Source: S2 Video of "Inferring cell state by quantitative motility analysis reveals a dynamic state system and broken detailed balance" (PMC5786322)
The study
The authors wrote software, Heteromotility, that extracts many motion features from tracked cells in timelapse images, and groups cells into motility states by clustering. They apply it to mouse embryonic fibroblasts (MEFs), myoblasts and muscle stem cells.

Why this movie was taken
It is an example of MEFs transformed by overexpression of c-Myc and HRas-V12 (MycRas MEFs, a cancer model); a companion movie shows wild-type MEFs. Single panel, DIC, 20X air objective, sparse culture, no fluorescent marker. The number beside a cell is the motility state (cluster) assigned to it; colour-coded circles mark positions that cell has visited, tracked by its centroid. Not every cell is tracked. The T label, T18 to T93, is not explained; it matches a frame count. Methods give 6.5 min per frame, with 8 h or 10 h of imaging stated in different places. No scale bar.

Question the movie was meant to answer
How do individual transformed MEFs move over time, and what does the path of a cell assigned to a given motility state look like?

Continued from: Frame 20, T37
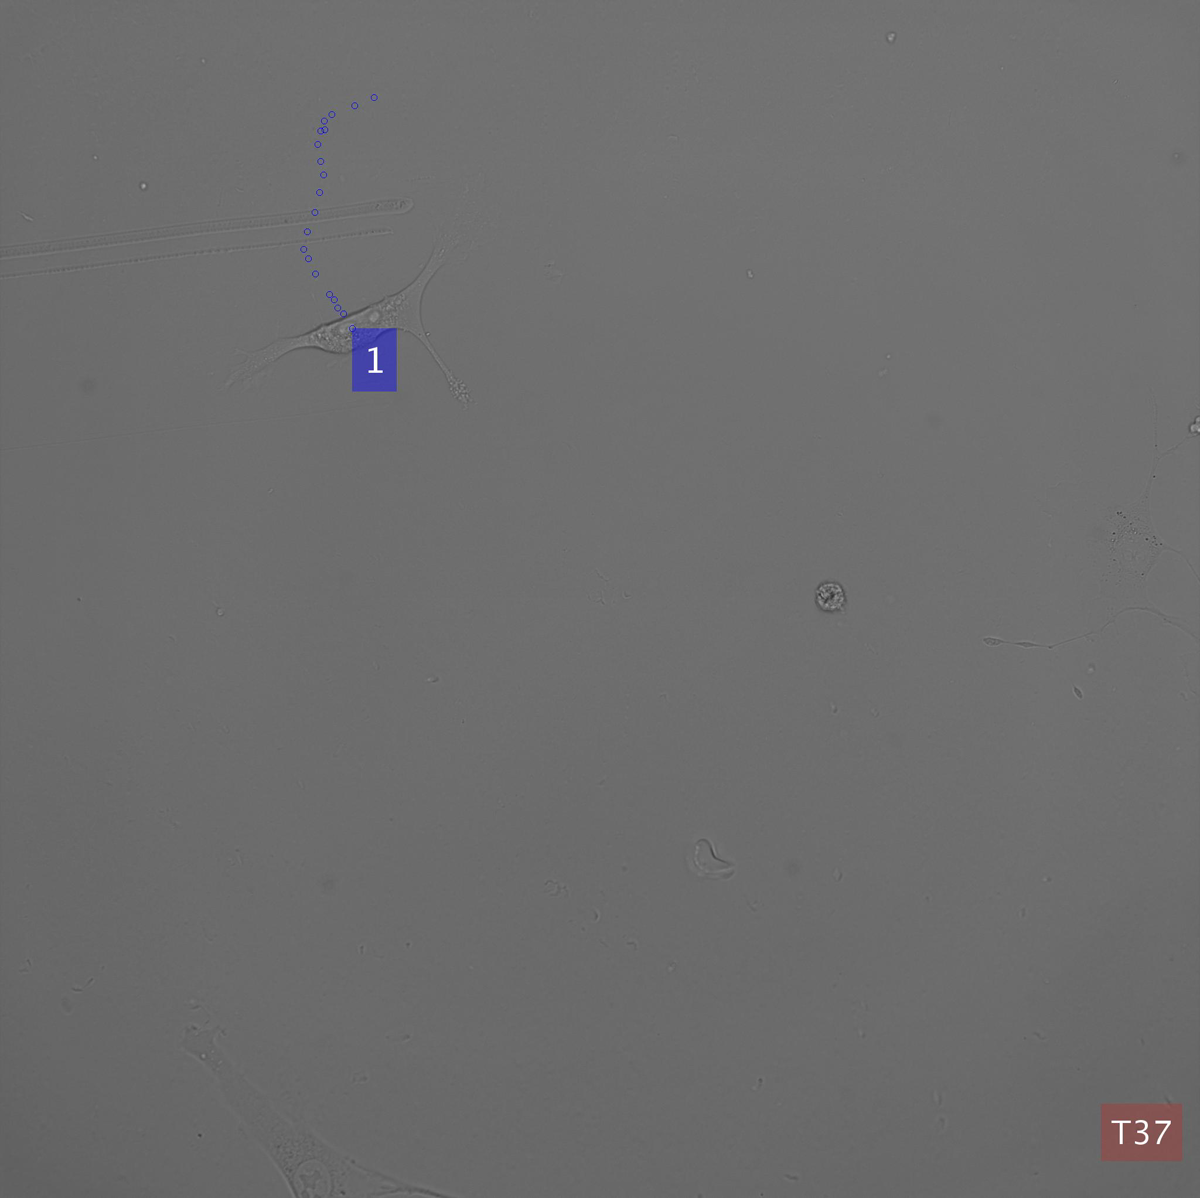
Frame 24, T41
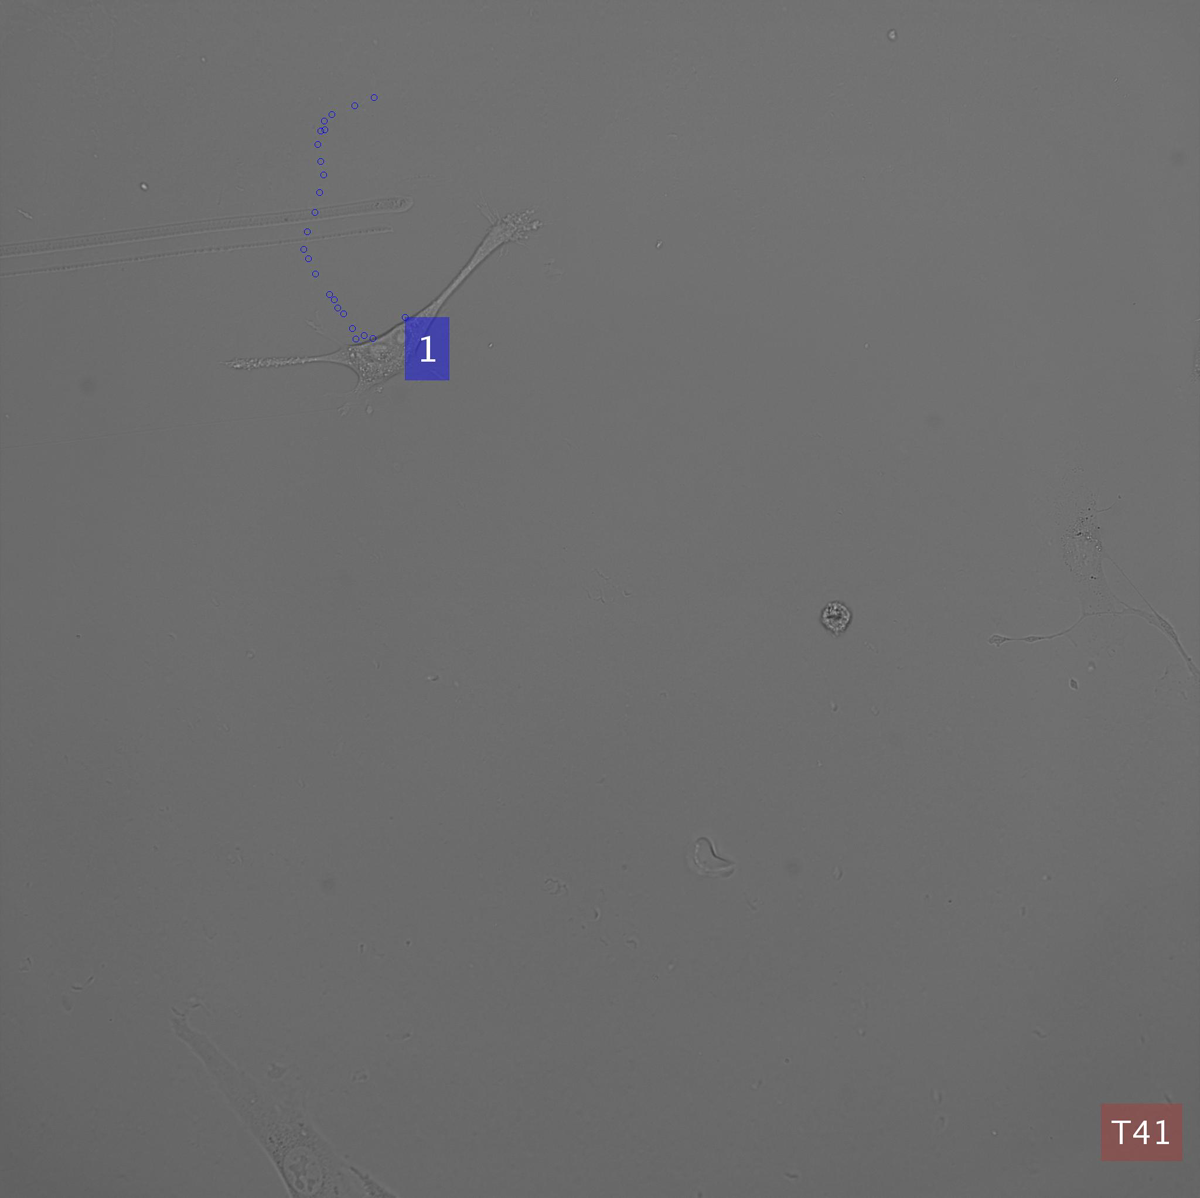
The tracked fibroblast resolves its three-way pull by losing an arm. The knobbly strand remains at T38 but is gone by T39, supporting the T37 suspicion that it had become a tether. This leaves a spindle pulled between two opposed arms.

Neither arm becomes a stable front. The arm passing the scratch ends keeps a faint fan through T40. By T41 the fan has shrunk to a knobbly tip with fine fibres, probably as adhesions failed and actomyosin pulled the membrane in. The opposite arm thins to a straight, beaded strand. Meanwhile a new ragged margin spreads from the body itself, perhaps because Rac-driven actin assembly has moved there.

The centroid wavers to T40, then jumps toward the longer arm. The body makes no matching jump: its probable nucleus only creeps, in small steps that run partly across the arm's line. That centroid step therefore probably reflects changed cell outline more than migration.

At the right border, the granular cell and thin process now appear joined, so they may be one cell.

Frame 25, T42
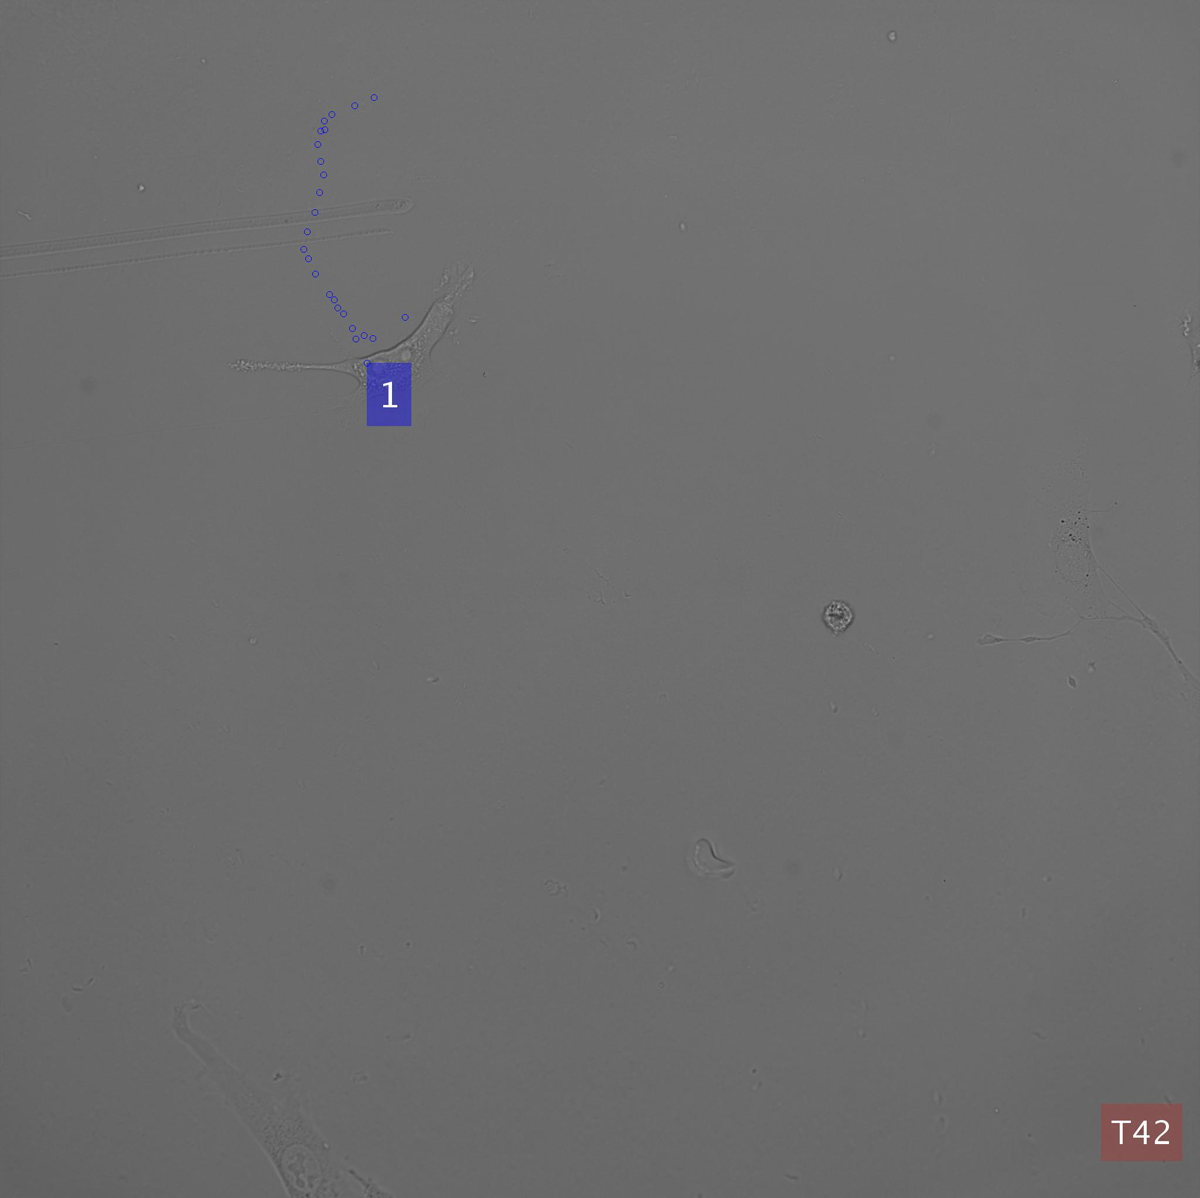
The tracked fibroblast is pulling in the arm that passed the scratch ends, in one fast recoil within a single frame interval (about 6.5 min). The arm loses roughly a third of its reach and its thin shaft becomes a thick, blunt extension of the body. Fine strands trail beyond it, probably retraction fibres left on remaining adhesions. Failing tip adhesions under actomyosin tension would explain both the speed and the thickening, as cytoplasm is squeezed into a shorter arm. That supports the T41 reading of a weakening front. The opposite strand barely shortens, so it probably still anchors the cell, and small ragged protrusions now edge the thickened arm's flank.

The centroid jumps back past its T40 position, by half as much again as the T41 step, while the probable nucleus moves only about a quarter as far. This confirms that both jumps largely follow outline rather than translocation, and would inflate any speed measured for this cell.

A new ragged cell edge probably enters at the right border, while the neighbouring thin process extends slightly again.

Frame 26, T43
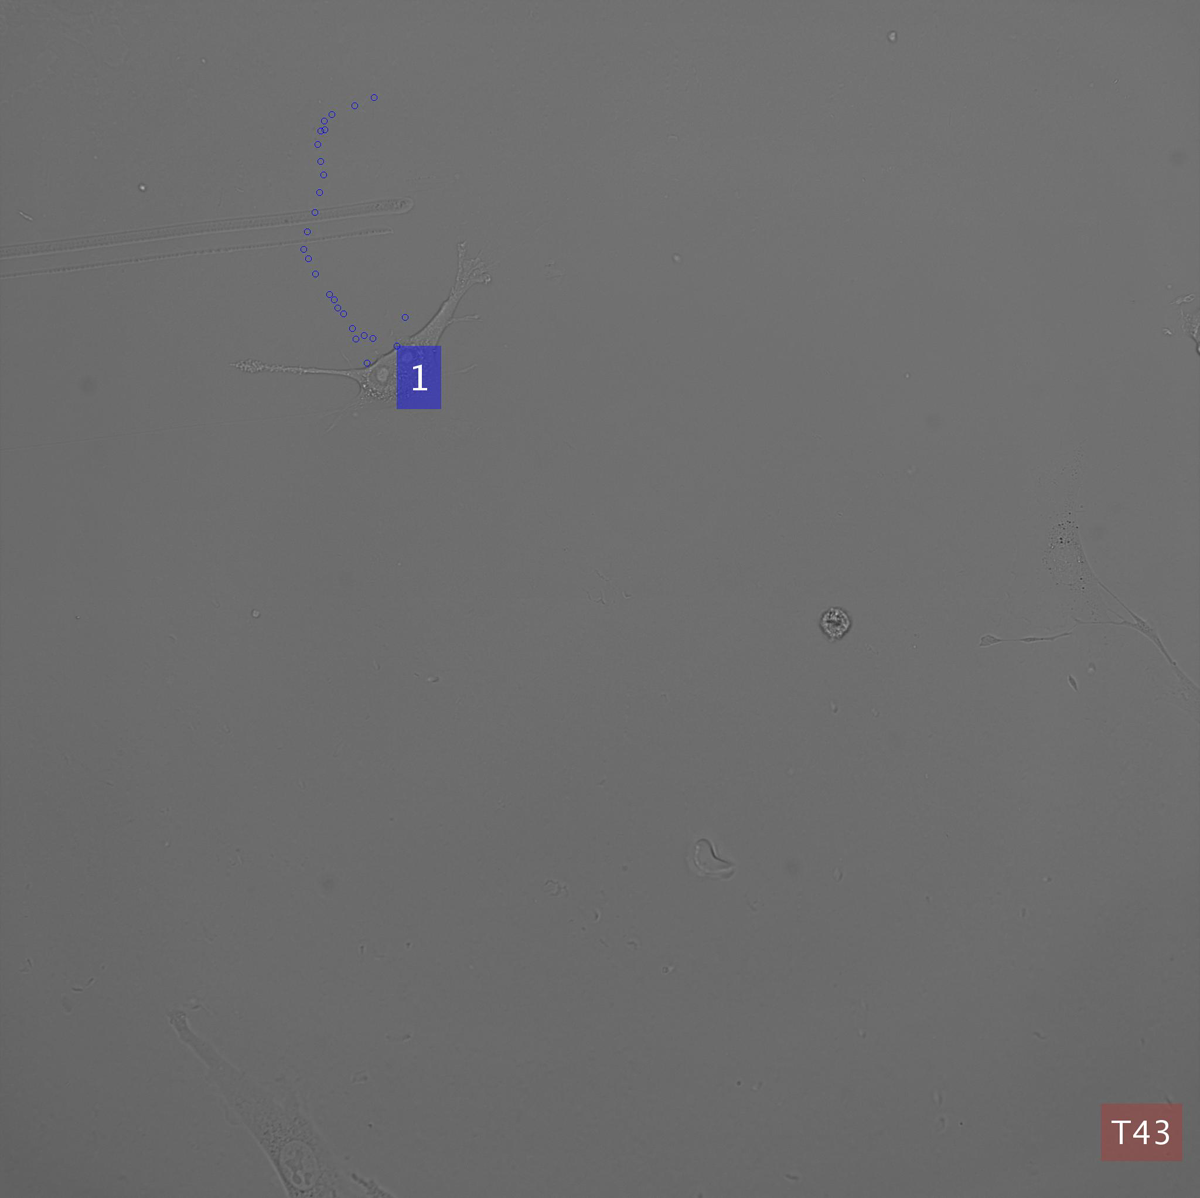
The tracked fibroblast pushes the recoiled arm out again instead of absorbing it, so the T42 view of a failing front was premature. Within one frame interval, the blunt arm regains some of its lost reach. Its shaft slims and its tip splays into a small, ragged fork. Actin assembly and new adhesions probably restarted at the tip, perhaps along retraction fibres still stuck to the substrate.

Along the arm's flank and the body's underside, the ragged edges give way to fine, straight strands. These are probably retraction fibres left as the margin pulled in, while the spike on the flank could instead be a small new protrusion. The opposite strand holds its length, so the cell remains stretched between two anchors.

The centroid swings back toward the arm, but the body hardly moves, so this is again mostly change of outline. The nucleus is marked by two bright, rounded profiles, one now beneath the label, that can be traced back to the first frame. Each is only about a quarter as wide as the lower cell's nucleus, and the pair is close enough to fit inside one nucleus, so they are probably two nucleoli.

The granular cell inches inward as its link to the thin process becomes fainter.

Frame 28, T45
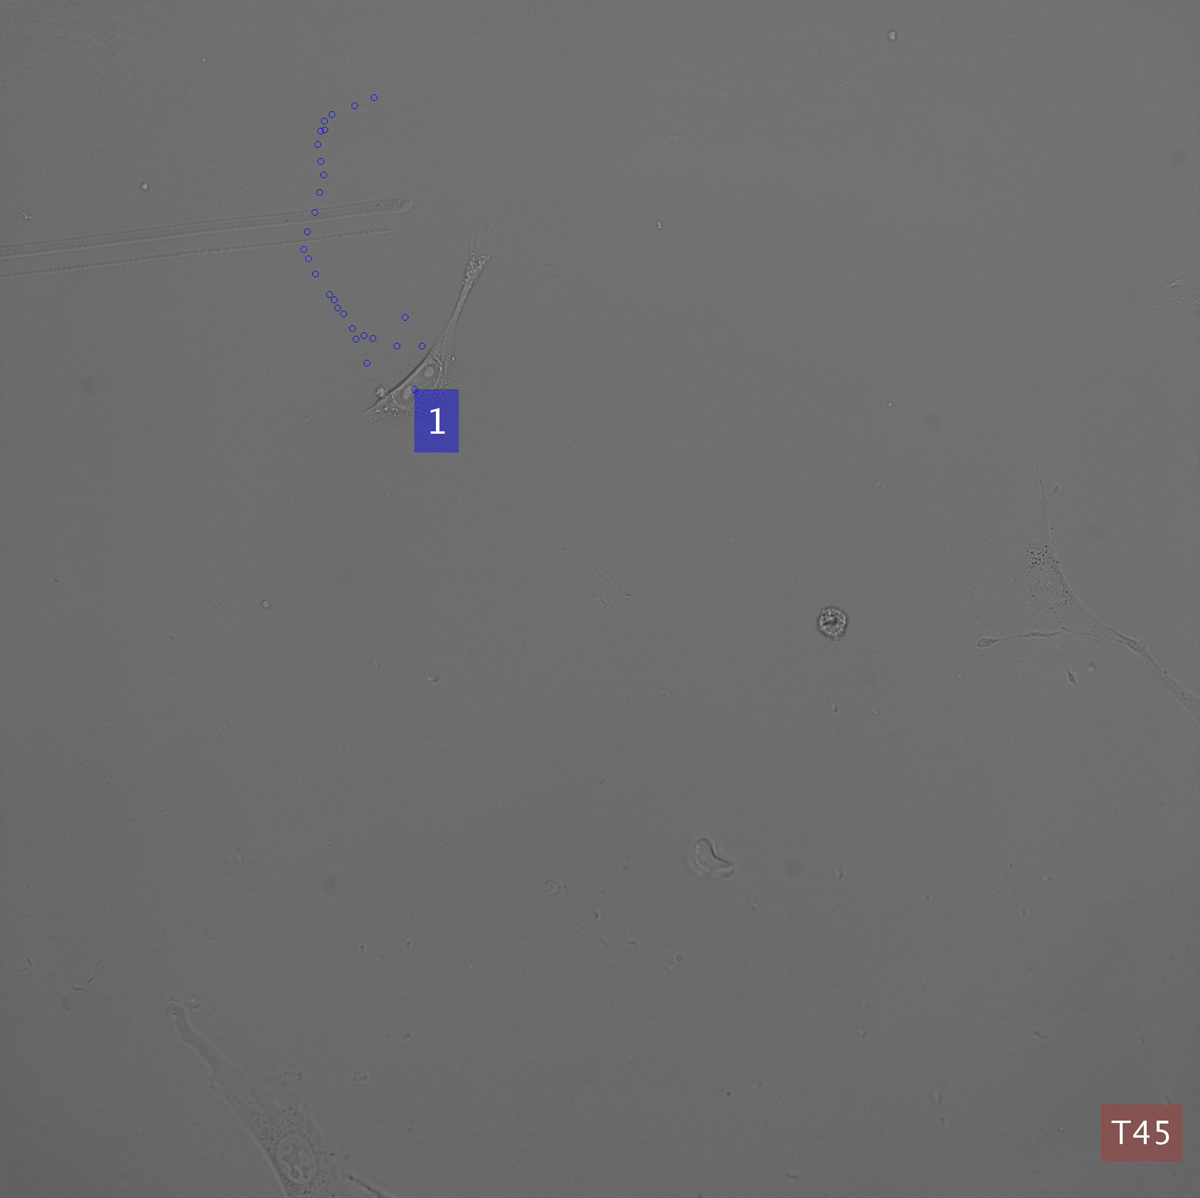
The tracked fibroblast breaks its stalemate by losing the strand opposite the surviving arm. The strand is still attached at T44, only slightly shorter, then gone one interval (about 6.5 min) later. Its base is now a pointed corner with a small rounded knob, probably collapsed membrane. Adhesion failure followed by elastic and actomyosin recoil fits this suddenness better than slow disassembly.

The surviving arm keeps its tip position but slims, and its fork gathers into a granular tip trailing fine fibres. It therefore acts as an anchor around which the freed body swings sideways, away from the lost strand. The two nucleolus-like profiles barely move to T44, then shift together with constant spacing, so this centroid jump includes real translocation. The fixed spacing through such a change of shape fits two nucleoli held in one nucleus better than two separate nuclei.

At the right, the granular cell advances and extends a thin process. Its body now visibly joins the side process and trailing strand, strengthening the one-cell reading. The ragged edge near the border withdraws, leaving faint traces.

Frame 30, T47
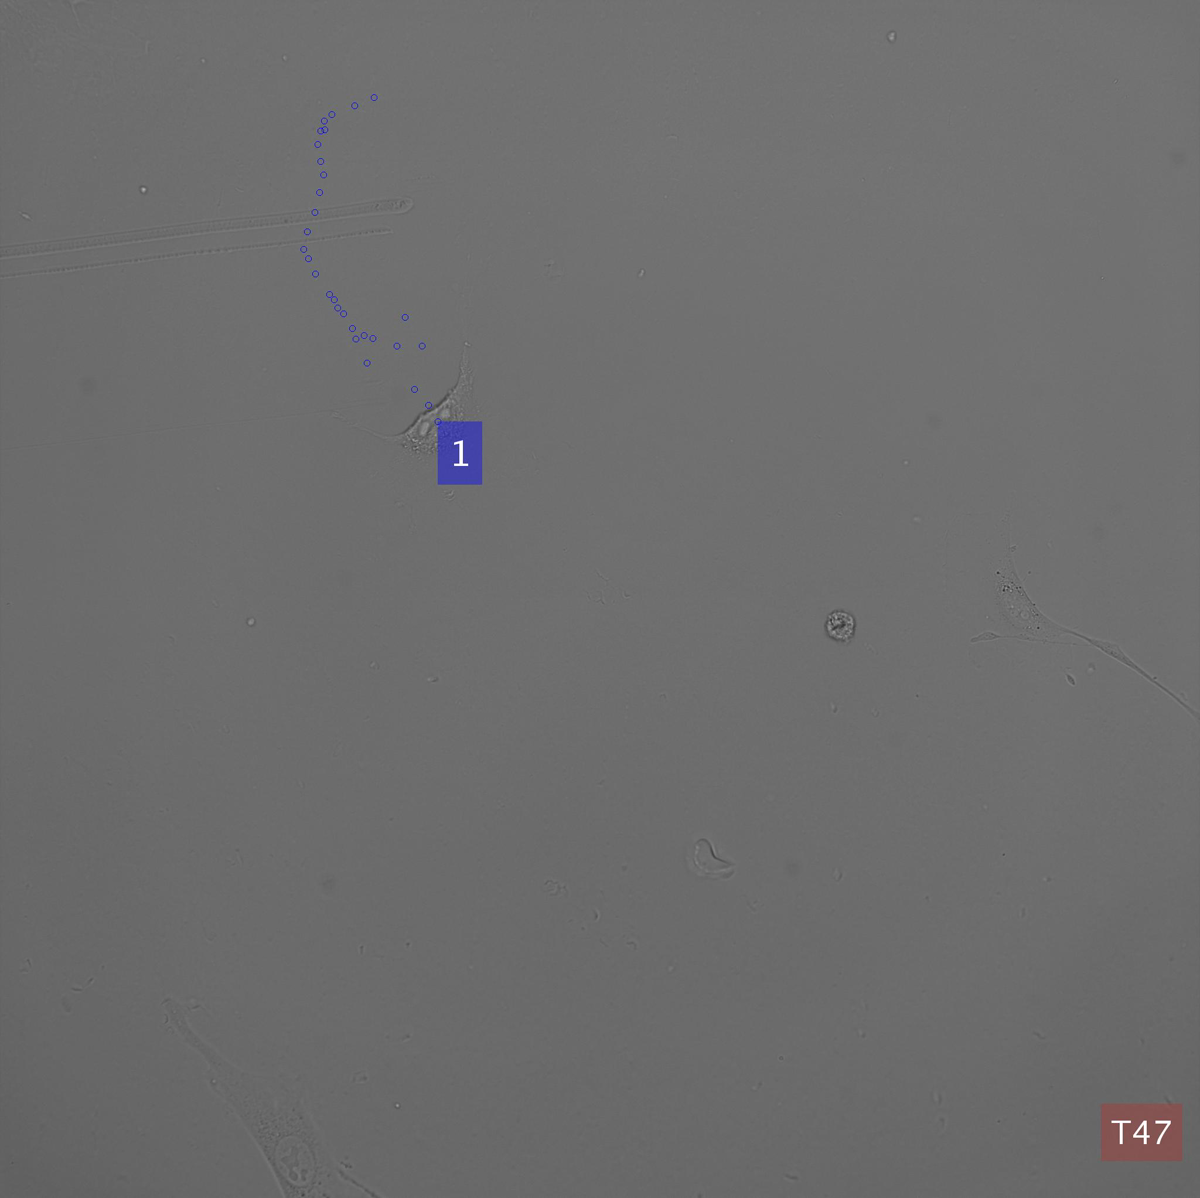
The tracked fibroblast loses its last long arm too, which frees the body to travel. By T46 the arm that held firm at T45 has recoiled to a short point, so that anchor was brief, although faint fibres still run toward its old tip. Adhesion failure followed by elastic and actomyosin recoil again fits this speed, and the knob at the opposite corner is absorbed.

The cell now looks like a squat crescent moving broadside. Its smooth, slightly concave edge trails between two tapering tips, while the opposite, ragged and granular margin leads, probably by actin-driven protrusion, though the label hides part of it. The thin strand at the second tip could be a retraction fibre left as the body moves off, rather than a new front. The nucleolus-like profiles shift with the centroid in two moderate, aligned steps, so this is mostly true translocation.

The granular cell at the right also advances: its body swings toward the side process, its upper process shortens, and its trailing strand slims. The lower cell's arm has nearly paused.

